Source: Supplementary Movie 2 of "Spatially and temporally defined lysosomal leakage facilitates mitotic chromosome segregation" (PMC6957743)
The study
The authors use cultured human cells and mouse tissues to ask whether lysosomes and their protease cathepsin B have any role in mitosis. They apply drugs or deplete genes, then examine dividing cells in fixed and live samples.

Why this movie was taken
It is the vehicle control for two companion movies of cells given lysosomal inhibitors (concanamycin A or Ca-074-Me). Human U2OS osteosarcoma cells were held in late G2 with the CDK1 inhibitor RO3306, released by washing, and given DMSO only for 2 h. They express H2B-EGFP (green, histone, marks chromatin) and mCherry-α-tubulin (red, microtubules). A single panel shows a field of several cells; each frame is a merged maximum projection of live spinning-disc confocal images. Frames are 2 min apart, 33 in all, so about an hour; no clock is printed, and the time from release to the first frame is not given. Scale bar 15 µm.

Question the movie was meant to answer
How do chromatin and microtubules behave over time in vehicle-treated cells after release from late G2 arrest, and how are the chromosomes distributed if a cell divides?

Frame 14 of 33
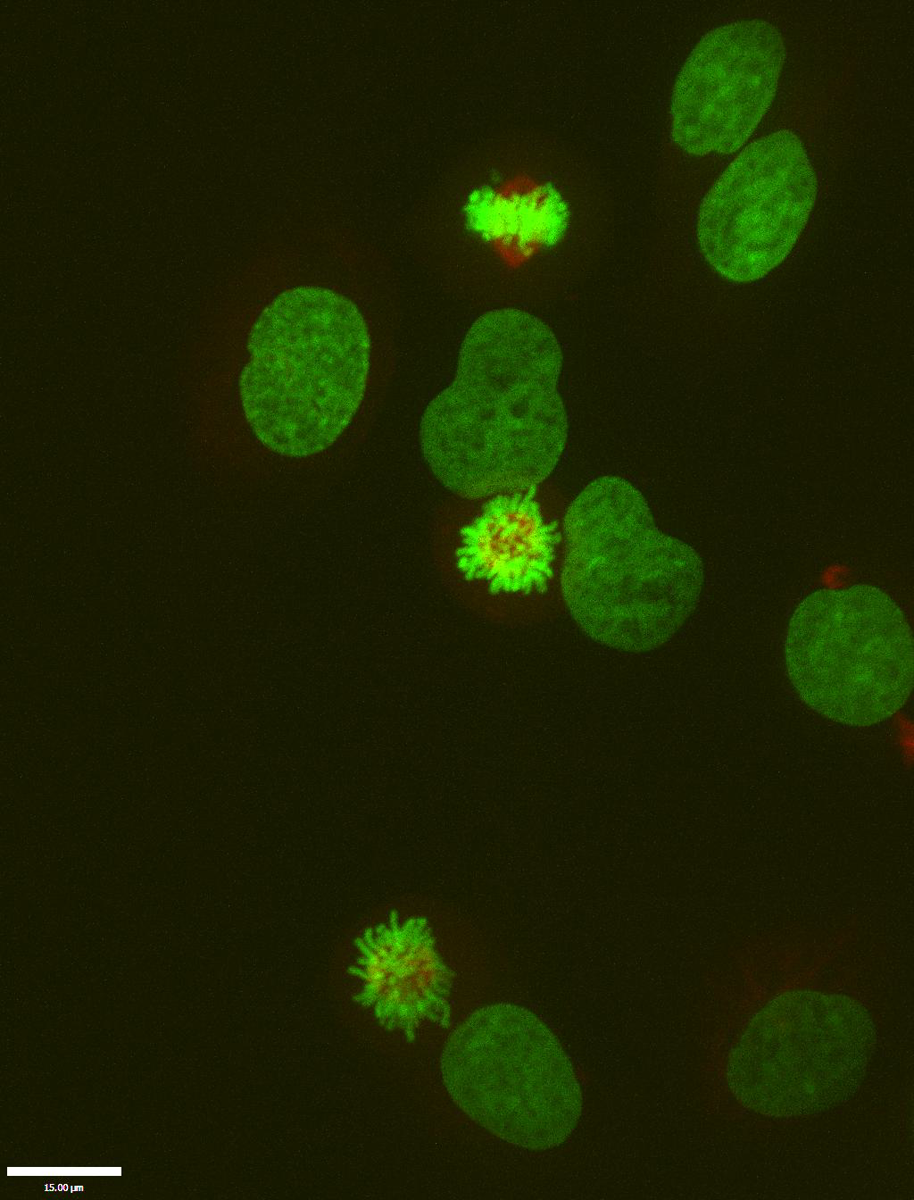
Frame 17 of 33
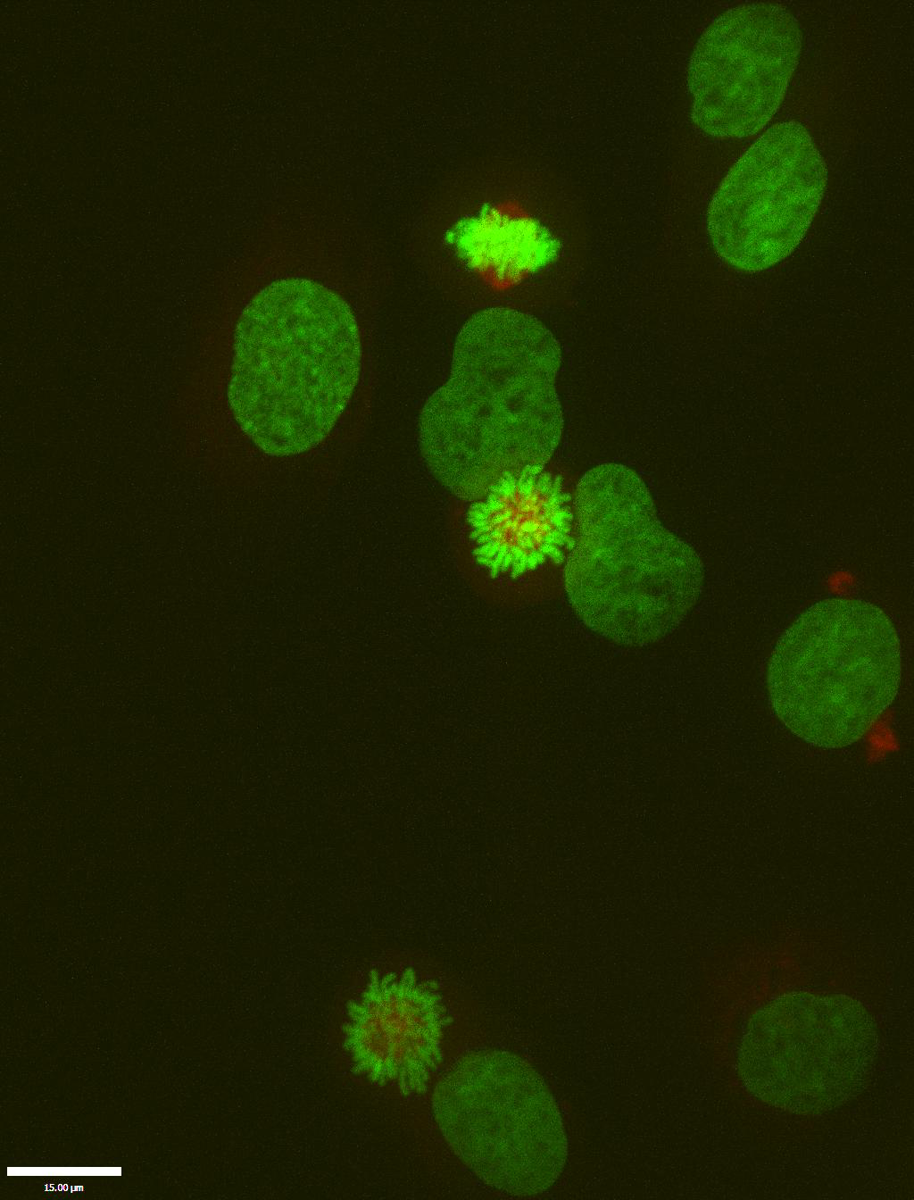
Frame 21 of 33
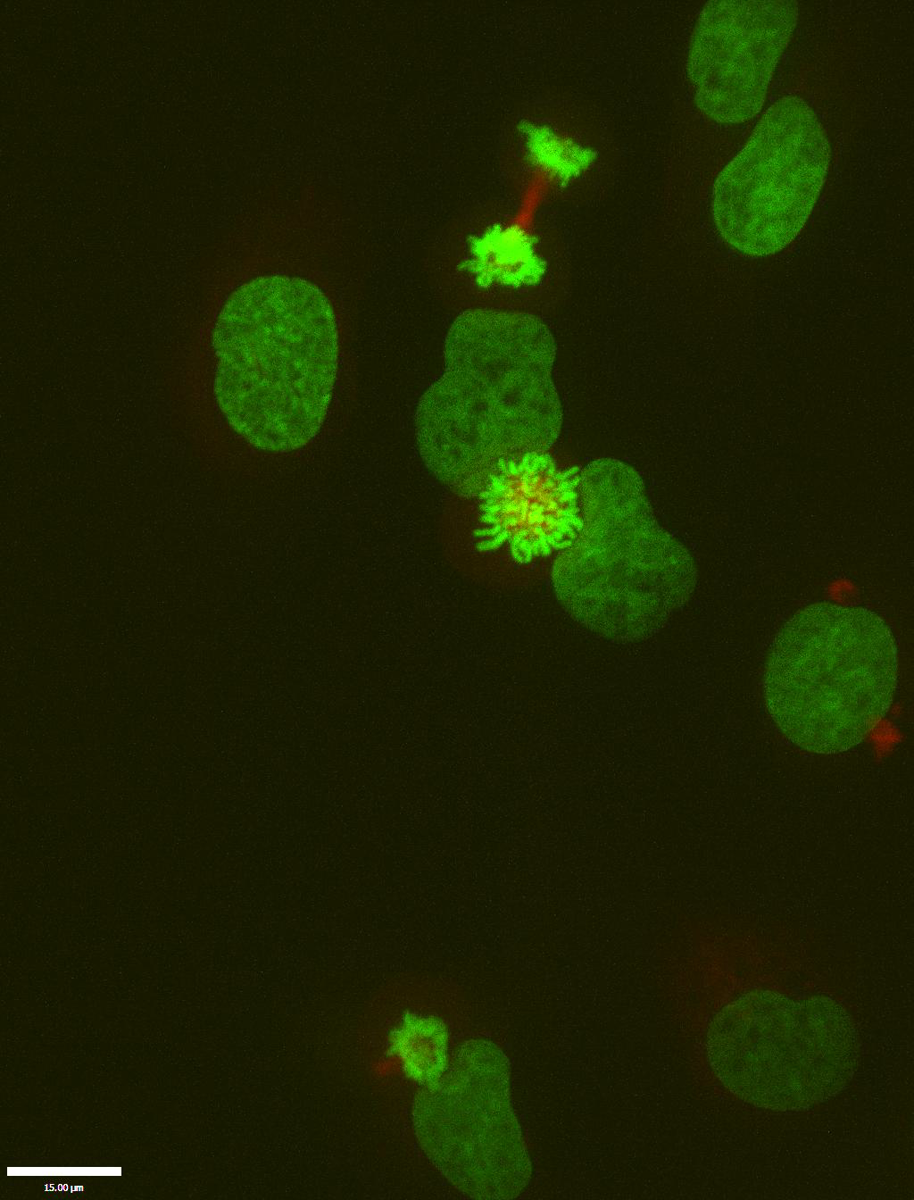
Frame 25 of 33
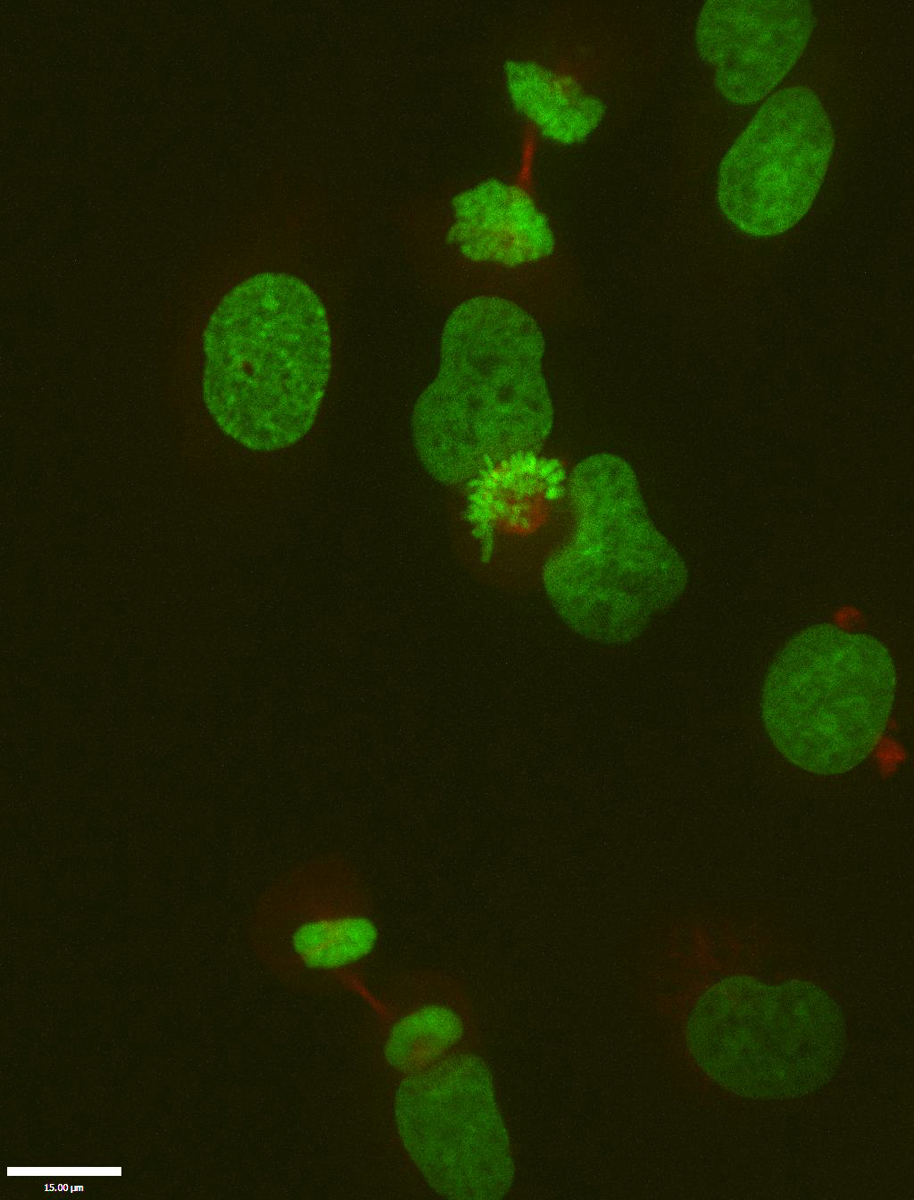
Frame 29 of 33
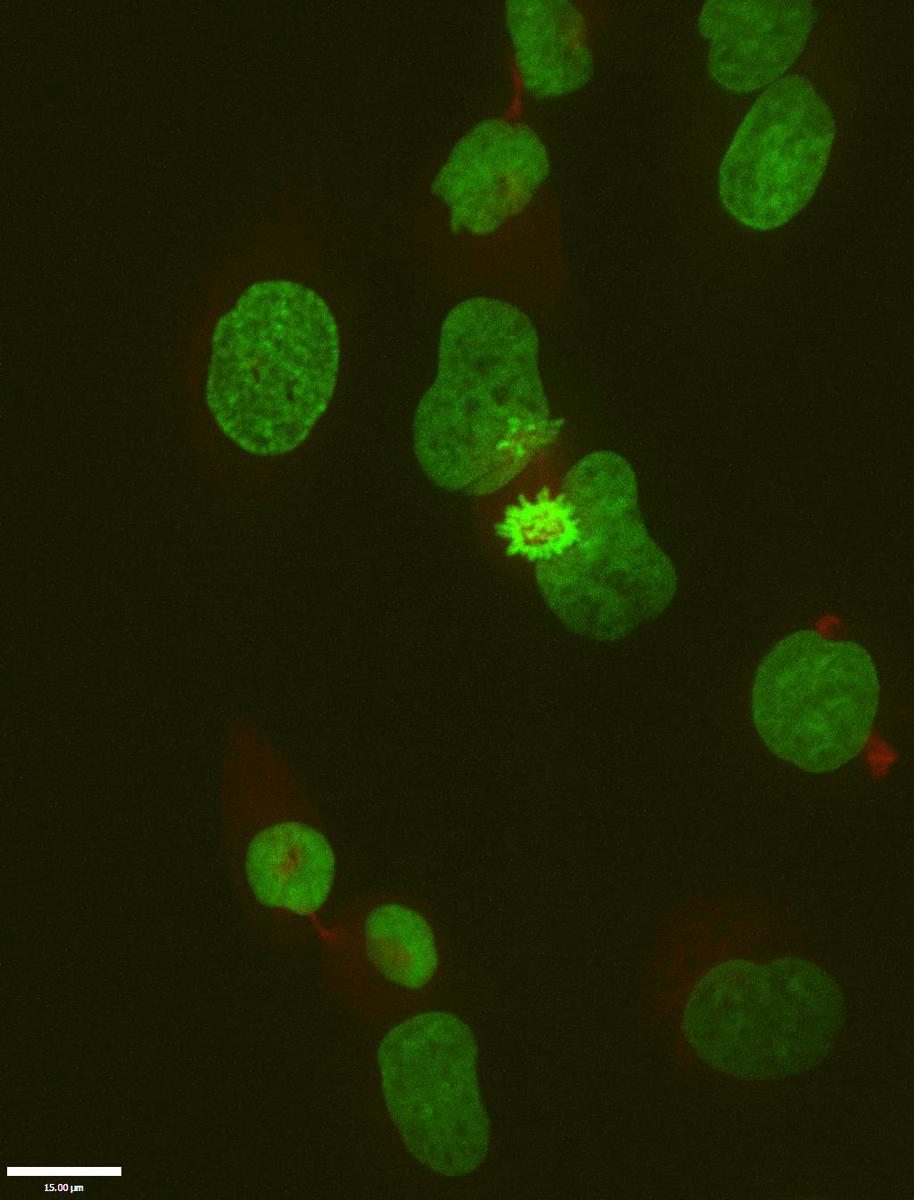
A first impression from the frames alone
Spindles reorient in depth just before or at anaphase. Seen: the upper cell's side-view plate opens into a rounded disc for one frame (18), and its sisters are apart in frame 19. The central rosette stays end-on for about 20 minutes, tips through an arc and a broad mass in frames 25-27, and splits by frame 28. The lower-left rosette is end-on until frame 18, but its two sets are later displaced sideways in the image plane. So all three divisions show a change of apparent axis within a few minutes of anaphase. Known: cortical NuMA and dynein pulling rises as CDK1 activity falls, mainly at anaphase. Inference: a late rise in cortical force, or a late turn toward the substrate plane, may come before cohesin cleavage. If so, tilting would be an early visible sign of metaphase exit. Three cells and 2-minute sampling leave chance as a real alternative.

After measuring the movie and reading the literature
One spindle tipped over shortly before chromosomes separated
Of three dividing cells said to tilt their spindle just before separating chromosomes, only one clearly did so (1 of 3); the second was most likely already separating its chromosomes, and the third was still end-on when it split.

The claim is that three control U2OS cells each swing their spindle in depth just before or at anaphase, perhaps because cortical pulling rises before sister cohesion is lost. A clear pre-anaphase swing exists in 1 of 3 cells and in 0 of 8 divisions in other movies. The decisive test, spindle angle in 3D with a clock for CDK1 loss, cannot be run on these projections.

The upper cell's plate rounds up for one frame, frame 18 (aspect 0.56 to 0.82). Had the spindle turned end-on, its poles would overlap. They sit at opposite edges of the disc, and the tubulin axis is no shorter, 12.6 against 11.5 µm. In 4 of 8 reference divisions a side-on plate likewise becomes a disc for one frame, then two sets. At 2-min sampling this is what anaphase onset can look like. Two measurements count against a pure side view: the gap between sister sets is shallow, and the lower sister at frame 19 is unusually face-on. Some tilt therefore probably accompanies anaphase.

The central cell really turns. It is end-on for about 20 minutes to frame 24; in frames 25-26 the poles emerge at opposite sides and the rosette becomes an arc, then a bar. The cell body moves about 1 µm while the spindle shifts 3.7 µm, favouring rotation inside the cell. Frame 27 is probably early anaphase and frame 28 certainly is, so the turn shows 4-6 minutes before separation.

The lower cell is end-on in frame 18, and its visible sister set is still largely end-on in frame 19, when separation has begun. The other set is nearly absent for several frames, then reappears, which fits division along depth followed by late flattening. Tilting first is therefore not required, though a partial tilt between frames could be missed.

Two of the three cells turned from side-on to end-on early in mitosis, so large depth rotations are not confined to metaphase exit. The eight other divisions all began nearly flat, seven under inhibitor or CTSB depletion, so they test the idea weakly.

The parts of the source paper read do not discuss spindle axis. The nearest paper opened links spindle movement to anaphase onset in frog epithelium; NuMA and dynein action at metaphase and anaphase is established. What is seen is one late rotation. Its cause is untested, and ordinary wandering or correction is the simplest reading.

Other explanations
A. Late rise in cortical NuMA/dynein force tips spindles before cohesin cleavage (the reader's idea), about 6%. For: central cell timing, 1 of 3. Against: lower cell separated while still end-on; 0 of 8 other divisions, a weak test; published NuMA release from CDK1 control is at anaphase, whereas this turn starts 4-6 min before visible separation. Untested: no force, NuMA or CDK1 readout.
B. Anaphase waits until the spindle lies flat, about 5%. For: central cell end-on about 20 min, then turned and divided; frog epithelial precedent. Against: the lower cell entered anaphase end-on.
C. Whole-cell rolling or pressure from neighbouring nuclei for the central cell, about 10-15% (can overlap with the best explanation). For: it lies between two nuclei. Against: halo moved about 1 µm, spindle about 3.7 µm; a round halo could hide rolling.
D. Focus or stage jump, under 5%. Against: three usable neighbouring nuclei show no shared jump at f25 and the poles change position. Slow focus drift does exist.
E. Depth clipping helps make the arc in f25: about 60% as a contributor, but it cannot create two side-view poles.

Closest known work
Nearest opened: PMC5839792 (Myo10-Wee1; passages opened). Frog embryo epithelial spindles slowly rotate after metaphase, then oscillate to the cortex, and anaphase onset correlates with on-target cortical contacts (citing Larson and Bement 2017, not opened). Same: spindle movement before and linked to anaphase. Differs: mainly in-plane movement, epithelium, 100 cells. Left as new: only one depth tilt in one U2OS cell.
PMC4169663 (review; passages opened): NuMA/dynein act at the cortex in metaphase and, independently of LGN, in anaphase; speculates on anaphase correction of misoriented spindles. Differs: at anaphase, not before it.
PMC6240335 (Plk1-NuMA; passages opened): cortical NuMA/dynein in metaphase and anaphase in human cells. Differs: no pre-anaphase tilt timing in the passages read.
PMC4323648 and PMC7758162 (abstracts only): metaphase spindle alignment with the substratum.
PMC151436 (spindle rotation in developing brain, by title) could not be opened.

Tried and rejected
Plate aspect ratio alone as a tilt measure: rejected, because early anaphase gives the same rounding. Summed green intensity as a measure of chromatin leaving the stack: rejected, since a maximum projection changes with view angle and the display saturates. Neighbour-nucleus focus test on the two-lobed nucleus: contaminated by the mitotic cell. A fixed green threshold merged the central cell with neighbouring nuclei, so red spindle shape was used. A fixed green threshold failed on the dimming lower cell; its images and red channel were used. The first profile script crashed on the greyscale Movie 5 and was rerun. No 3D angle can be recovered.

